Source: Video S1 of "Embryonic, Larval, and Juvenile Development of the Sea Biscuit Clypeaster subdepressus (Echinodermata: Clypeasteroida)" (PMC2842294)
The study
The authors collected adult sea biscuits off São Paulo State, Brazil, obtained eggs and sperm, and documented development from fertilization through larvae to juveniles raised in the laboratory.

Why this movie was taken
It is part of the basic description of spawning. It is a close-up of the body surface of one adult female around a gonopore. Adults have gonopores at the apex, with a genital papilla at the end of each gonoduct; spines surround this area. The text cites the movie when describing spawning induced by injecting KCl solution into the body cavity, so this female was probably induced, though the caption does not say so. There is a single panel in natural colour, with no fluorescent markers or labels; the pale round objects are eggs. The frame interval, playback speed and scale bar are not given; main papillae are described as 2–3 mm long. The last frame is much darker than the first, probably a video fade-out.

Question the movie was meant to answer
How do eggs leave the female at the genital papilla, and how does their flow behave over time?

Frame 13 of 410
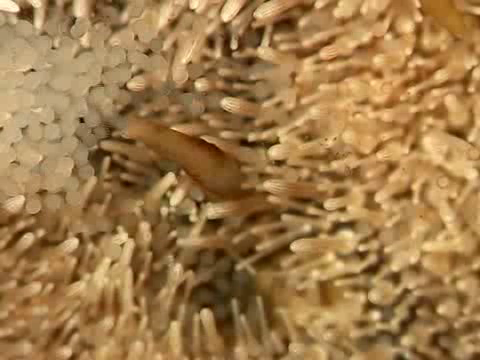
The brown, tapering tube standing up among the spines is probably the female's genital papilla, the soft outlet of a gonoduct that carries eggs from the ovary through a gonopore in the test. In sea urchins and their relatives, spawning is driven by muscle in the gonad wall, which squeezes ripe eggs down the duct. KCl injected into the body cavity depolarises that muscle and triggers the contraction, probably the stimulus used here. The papilla then acts as a nozzle, lifting eggs clear of the dense spine coat so they can disperse and meet sperm in the water. The surrounding spines, their ridged calcite shafts visible at several tips, are movable on muscular bases, and ciliated epithelium on echinoid spines commonly drives surface currents; either could shift shed eggs.

Spawning has already begun: hundreds of pale, round eggs of similar size lie piled just beyond the papilla's narrow end, with some lodged between neighbouring spines. That accumulation suggests release has so far outpaced dispersal. The papilla is extended and points toward the pile, but I cannot resolve eggs inside it or leaving its tip. One frame cannot show whether flow is continuous, pulsed or paused; the following frames should test that.

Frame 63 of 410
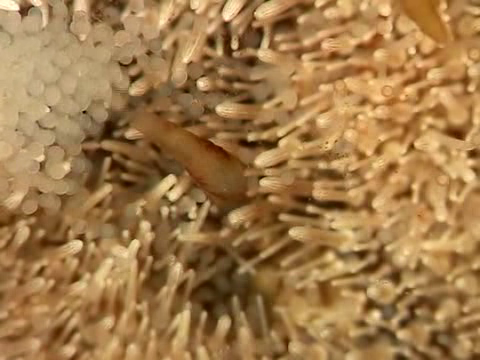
The female is releasing eggs steadily through this papilla. From frame to frame, pale eggs come into view right beside the opening and join the pile, and the whole visible mass slides away from the tip in a spreading fan while the spines beside it keep their places. The eggs move at roughly a tenth of an egg diameter per frame, so over these 50 frames they travel about four egg diameters. Eggs pushed from behind would spread this way, whereas a passing current should also carry off the loose eggs between the spines, and those barely move. I cannot see eggs inside the papilla, and the tube stays extended without a clear change in girth or a contraction wave, so the driving squeeze probably lies deeper, in the ovary.

The female's spines are also stirring. Beside the papilla's base, one ridged spine first swings away from the tube and then tilts so its shaft looks shorter, while neighbours lean by different amounts. That mismatch fits separate muscles pivoting each spine on its tubercle, but no egg is clearly being carried by a spine here. The tapered structure at the far edge, which also bends, may be a second papilla.

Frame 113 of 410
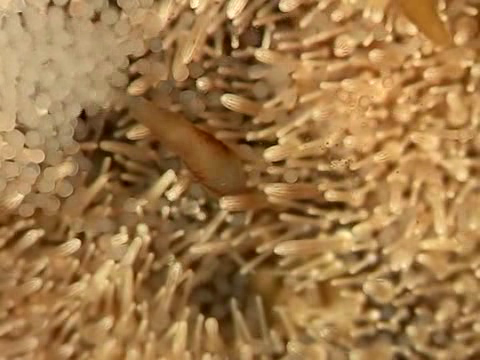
The female keeps feeding eggs into the pile without a jet or a pause. Eggs beside the papilla's tip move off one after another, and the mass beyond them goes on spreading away from the opening, fastest midway through this stretch and then somewhat slower. Pale eggs reach almost to the tip along one side, while a notch opens on the other as the stream swings past it and leaves a few slow eggs at its edge. This is displacement by new eggs rather than drift of a settled pile, because movement starts at the opening and fans outward while the lone eggs among the spines stay put. The exit itself is too blurred to follow one egg through it. The papilla keeps its length and girth, so no contraction wave of its wall is evident.

The spines keep pivoting independently. The one beside the papilla's base swings in early, coming to lie against the base, then largely holds there. Another sweeps down past a single egg to the base's outer side, yet that egg stays put, so spine movement alone does not necessarily clear eggs.

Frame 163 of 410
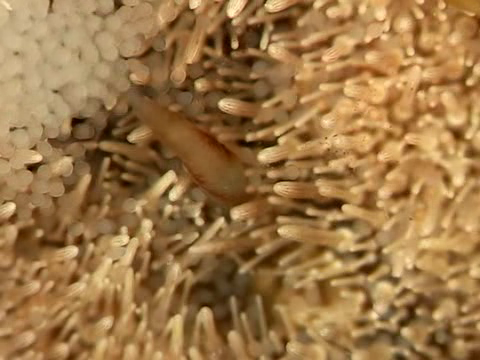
The female's egg stream continues, and the notch beside it widens because the eggs leave toward the far side of the pile. Eggs keep appearing close to the papilla's tip and moving outward at about a tenth of an egg diameter per frame, a little slower than their earlier peak. Below the tip fewer eggs arrive, so spines are uncovered there and a few single eggs remain among them. The papilla keeps its girth without any travelling bulge, as expected if steady pressure from the ovary drives the flow rather than squeezing by the papilla's own wall.

The second probable papilla swings gradually almost out of view while the spines around it remain, so this is local movement rather than animal drift. Muscle in its wall could bend or shorten it, though passing water could also push it. Spines pivot on their own schedules: one below the papilla shifts early, whereas the one against its base tilts away only near the end. A lone egg between neighbouring spines hardly moves, so the spines' motion still clears eggs poorly here.

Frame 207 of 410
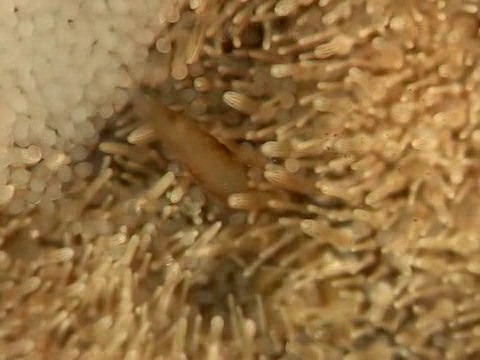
The female is still adding eggs, but the stream slows. Eggs continue to move away from the papilla's tip without stopping, now at roughly half the fastest pace seen earlier in this take. Dark gaps between eggs travel outward with them, so the mass is being pushed from the opening. Late in the interval the slower mass thickens and its edge fills back toward the tip and into part of the notch below. Weaker pressure from the ovary, fewer ripe eggs reaching the duct or resistance from the growing pile could each slow the flow. The papilla keeps its length and girth with no travelling bulge, so output looks continuous rather than pulsed. The last frames are softened by the start of a video transition, so the tube's paler look there is not evidence of filling.

Beyond the papilla, spines keep pivoting independently. One ridged spine tilts early, then holds; another swings its tip toward the papilla and settles more slowly. Eggs lodged between them become easier to see but barely move, supporting the earlier impression that spine motion alone clears eggs poorly.

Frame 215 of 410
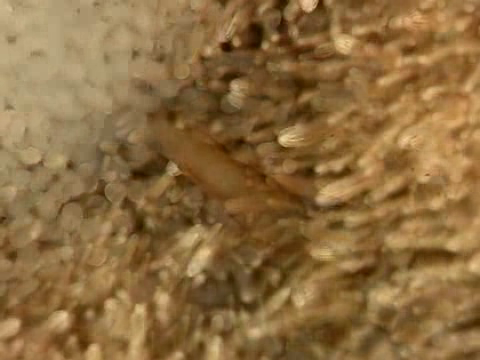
The female cannot be followed continuously across this interval, because one shot is dissolving into another of what is probably the same papilla. Ridged spine tips fade in place while others appear beside them without swinging across, so these changes are not muscle-driven spine movements. The papilla's apparent shift and its longer, lower-contrast base likewise come from two overlapping views, and say nothing about stretching or filling.

In the emerging shot the papilla is still extended, with its tip against a large egg mass, so the spawning posture persists across the two takes. More single eggs seem to lie among the spines below the tip, where the notch was relatively clear. If this shot was taken later, eggs have probably spread or been shed there in the meantime, but the elapsed time is unknown. Dark specks on the pile cannot be matched to the earlier ones, so any trend in flow must be judged afresh once the new shot is clear.

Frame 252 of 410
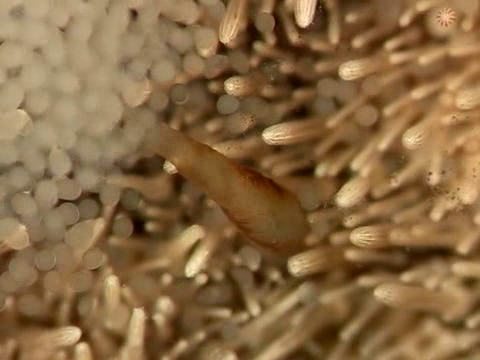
The female is moving eggs along the inside of the papilla in this second take, where the closer view lets them show through its wall. Pale rounded patches about the size of eggs travel one behind another from the swollen base toward the opening, without a pause. They cover about a quarter of an egg diameter per frame near the base and about a third midway along, as expected when a steady flow enters a narrowing tube. At the tip, eggs crowd closer until opening and pile merge, and early in the shot the pile spreads outward. The papilla's wall does not bulge or pinch as the eggs pass, so the push probably comes from the ovary behind them. The reddish-brown streaks beside the pale interior are probably pigment in the wall, because they stay still while the eggs move past.

Near that base, one spine tilts away while its neighbour swings in against the papilla, and farther off another turns its ridged tip toward us. These opposed movements again indicate separate muscular control. Single eggs beyond the tip stay nearly fixed, so nearby water currents look weak.

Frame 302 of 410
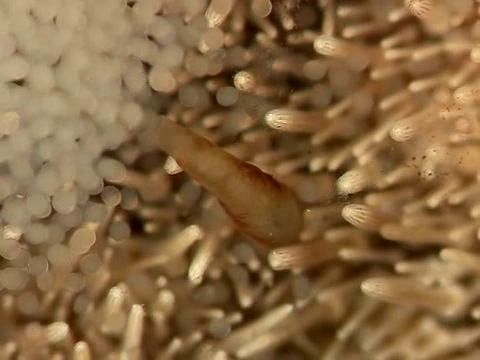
The female keeps sending eggs up the papilla and into the pile. Pale egg-sized patches still pass along the tube in unbroken succession, but more slowly than at the start of this take: speed falls by about a quarter midway along and somewhat more by the end near the base. Eggs pack more thickly along the pile's flank below the tip and partly cover spines there, while gaps on the opposite flank open midway and then partly close. The papilla keeps its length and girth with no travelling constriction, so the flow looks continuous but weakening rather than pulsed.

Near the papilla's base, two neighbouring spines swing together early until their tips meet or overlap. They stay close for a while, then the upper one draws back, leaving a gap, while the lower one largely holds its new position. Fine wisps with small particles, already clinging to the upper tip before the two meet, remain there afterwards; they are probably mucus or trapped debris. This could be local surface cleaning rather than egg transport: no egg is caught, and a lone egg beyond the papilla's tip barely moves.

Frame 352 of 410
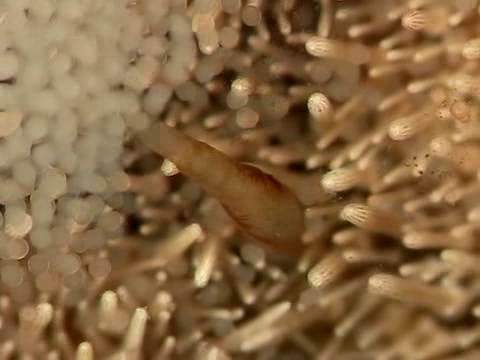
The female is still spawning, with eggs visibly on the move inside the papilla. Rounded pale patches travel in turn from base to tip, now at a little over a tenth of an egg diameter per frame near the base and about a quarter midway along. Around the middle of the interval pale eggs show at the opening itself before merging with the pile. The pile's visible surface moves far less than the eggs in the tube, so arriving eggs probably push in beneath it. Midway, a ridged spine tip briefly shows through the pile's edge beside the opening and is then largely hidden by eggs. The tube keeps its length and girth without a travelling bulge.

Two spines flanking the papilla swing away from it. One sweeps through an arc until its tip points more toward us; the other starts slowly, then clears the base. A second lone egg becomes visible beside the earlier one, probably uncovered or nudged into view. The two "cleaning" spines stay apart except for small adjustments, and debris still clings beneath the upper tip, so any cleaning is incomplete.

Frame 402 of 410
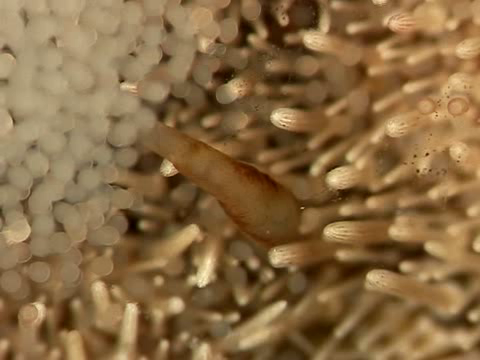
The female continues to release eggs at a low, fairly even rate while the papilla holds its spawning posture. Egg-sized patches still advance through the tube toward the opening without a stop, at a speed close to that of the preceding stretch and roughly half that near the base when this take began. Eggs close the small space beside the papilla's tip, and another spine tip appears within the pile and stays visible as the eggs rearrange. No contraction or travelling bulge crosses the papilla's wall, which again points to pressure from the ovary rather than pumping by the papilla.

The spines reverse their earlier swings. The two flanking spines that had moved away now turn back. One lowers its tip across the papilla's flank early and then nearly holds, while the other sweeps against the base and uncovers an egg that had been behind it. This back-and-forth suggests opposing muscles at each spine base, and again moves few eggs. The lower "cleaning" spine tilts away later, widening the gap, yet specks stay beneath its partner's tip, so coordinated cleaning now looks less certain.

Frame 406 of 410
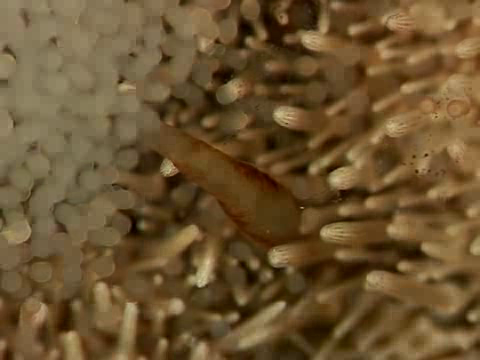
The female's egg flow does not visibly change in this very short interval. Faint pale patches inside the papilla still appear to shift toward the opening, but over so few frames, and as the picture darkens, their speed cannot be judged. The papilla keeps its length, girth and position, its tip stays buried at the edge of the egg mass, and eggs around the opening and lone eggs among the spines hold their places. The papilla's darker wall and the duller eggs come from the closing fade, so they say nothing about emptying, contraction or egg condition.

The spines are also still working. The lower of the two possible "cleaning" spines creeps steadily toward the papilla, while its upper partner and another ridged spine farther up shift slightly the other way. The spine against the papilla's base stays put. These small, opposed movements fit independent muscle control at each spine base rather than drift of the whole animal. Debris remains beneath the upper tip.

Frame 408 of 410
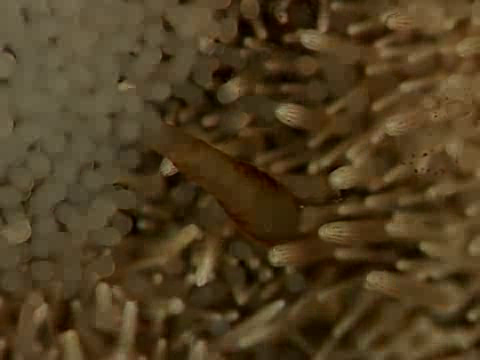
The female's spawning posture does not change over these two frame steps. The papilla keeps its length, girth and bend, and its tip stays against the egg mass. The lone eggs among the spines also hold their places. Faint patches in the papilla are still displaced slightly toward the opening, consistent with the egg flow carrying on, but the deepening fade makes single eggs impossible to follow. The darker papilla and eggs come from that fade.

The spines also keep moving slowly. The lower of the two possible "cleaning" spines creeps a little farther toward the papilla, continuing its earlier direction, while a ridged spine farther up shifts slightly away from it. The upper "cleaning" partner nearly holds, with debris still beneath its tip. Such small, unequal movements fit separate, low-level adjustments by the muscles at each spine base. They carry no eggs here, so they neither support nor weaken a role for spines in egg dispersal.

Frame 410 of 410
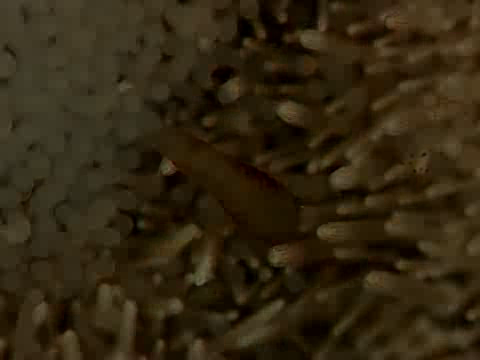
The female shows no sign of stopping egg output as the movie ends. Across the closing fade as a whole, the faint patches inside the papilla continue toward the opening, though in these last dark frames no single egg can be picked out. The papilla keeps its outline and bend, its tip still meets the egg mass, and the lone eggs among the spines stay in place. The lower of the two possible "cleaning" spines creeps very slightly farther toward the papilla, continuing its slow swing while its partner and the spine at the papilla's base hold. Muscles at that spine's base are therefore probably still adjusting it. The debris beneath the upper partner becomes hard to see, but the fade hides such fine detail, so this is not evidence that the spines cleared it.

The retained pile shows that shed eggs can gather at the papilla rather than disperse at once. In both takes eggs leave as an uninterrupted stream that slows with time; that the pressure behind it is low, and comes from the ovary, remains an inference from the gentle flow and the unmoving papilla wall.

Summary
The female sheds eggs through a soft genital papilla, the outlet of a gonoduct. In echinoids generally, contraction of the gonad wall drives eggs down the duct; KCl probably triggered it here. The papilla holds its opening among or above the spine tips.

Spawning had begun by frame 13, when hundreds of eggs already lay beyond the papilla. From then until about frame 202, eggs appeared beside the tip and moved away in a spreading fan, at roughly a tenth of an egg diameter per frame. This outflow never stopped, peaked around frames 50–85 and had fallen to about half its peak by frames 180–200. A dissolve around frames 202–220 separates this take from a closer one, probably of the same papilla, after an unknown interval. In that take eggs can be seen through the wall, moving in unbroken succession from the papilla's base to its opening. They travel faster in the narrower part of the tube, and their speed near the base falls by about half between frames 230 and 330, then levels off. The papilla remained extended, with no travelling bulge or contraction wave. Spines pivoted independently throughout but moved few eggs. The fade after frame 404 was not biological. Real time is unknown because no frame interval is given.

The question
The movie answers this well. Eggs leave through the papilla: in the second take pale egg-sized bodies move along inside it toward the tip (clear at frames 300–350), and pale eggs show at the opening (frames 320–329). In the first take eggs emerge beside the tip and push older ones outward, fastest near the opening. The flow is a continuous, gentle stream rather than a jet or separate pulses, and it slows within each take. The eggs collect as a pile instead of dispersing at once. That the stream is driven by low pressure from the ovary is an inference, supported by the papilla's steady shape while eggs pass. Eggs could not be seen inside the papilla in the first take. Rates cannot be given in seconds, and the cut and change of magnification prevent direct comparison between takes.

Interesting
1. Egg flow slows by about half in each take although the papilla's shape does not change (frames 75 to 200, and 230 to 330). The ovary's contraction may be weakening, ripe eggs may be running short, or the pile may resist the flow. The slowing is clear, its cause is not. Filming while the pile is gently washed away, and after a second KCl dose, would separate these.

2. A second probable papilla, visible at frame 13, swings almost out of view by frame 163 while nearby spines remain. Papillae may bend or retract separately. I am moderately sure it moved, but unsure that muscle moved it. Muscle staining and filming with and without a relaxant, in still water, would help.

3. Two spines near the base meet at about frames 258–280, then separate; fine wisps cling to the upper tip before they meet (frame 232) and specks persist beneath it at frame 402. This could be surface cleaning, though an unsuccessful one, or a chance contact. The movement is clear, but its function is uncertain. Adding coloured particles and tracking spine responses would separate cleaning from spontaneous movement, and close-up microscopy would identify the specks.

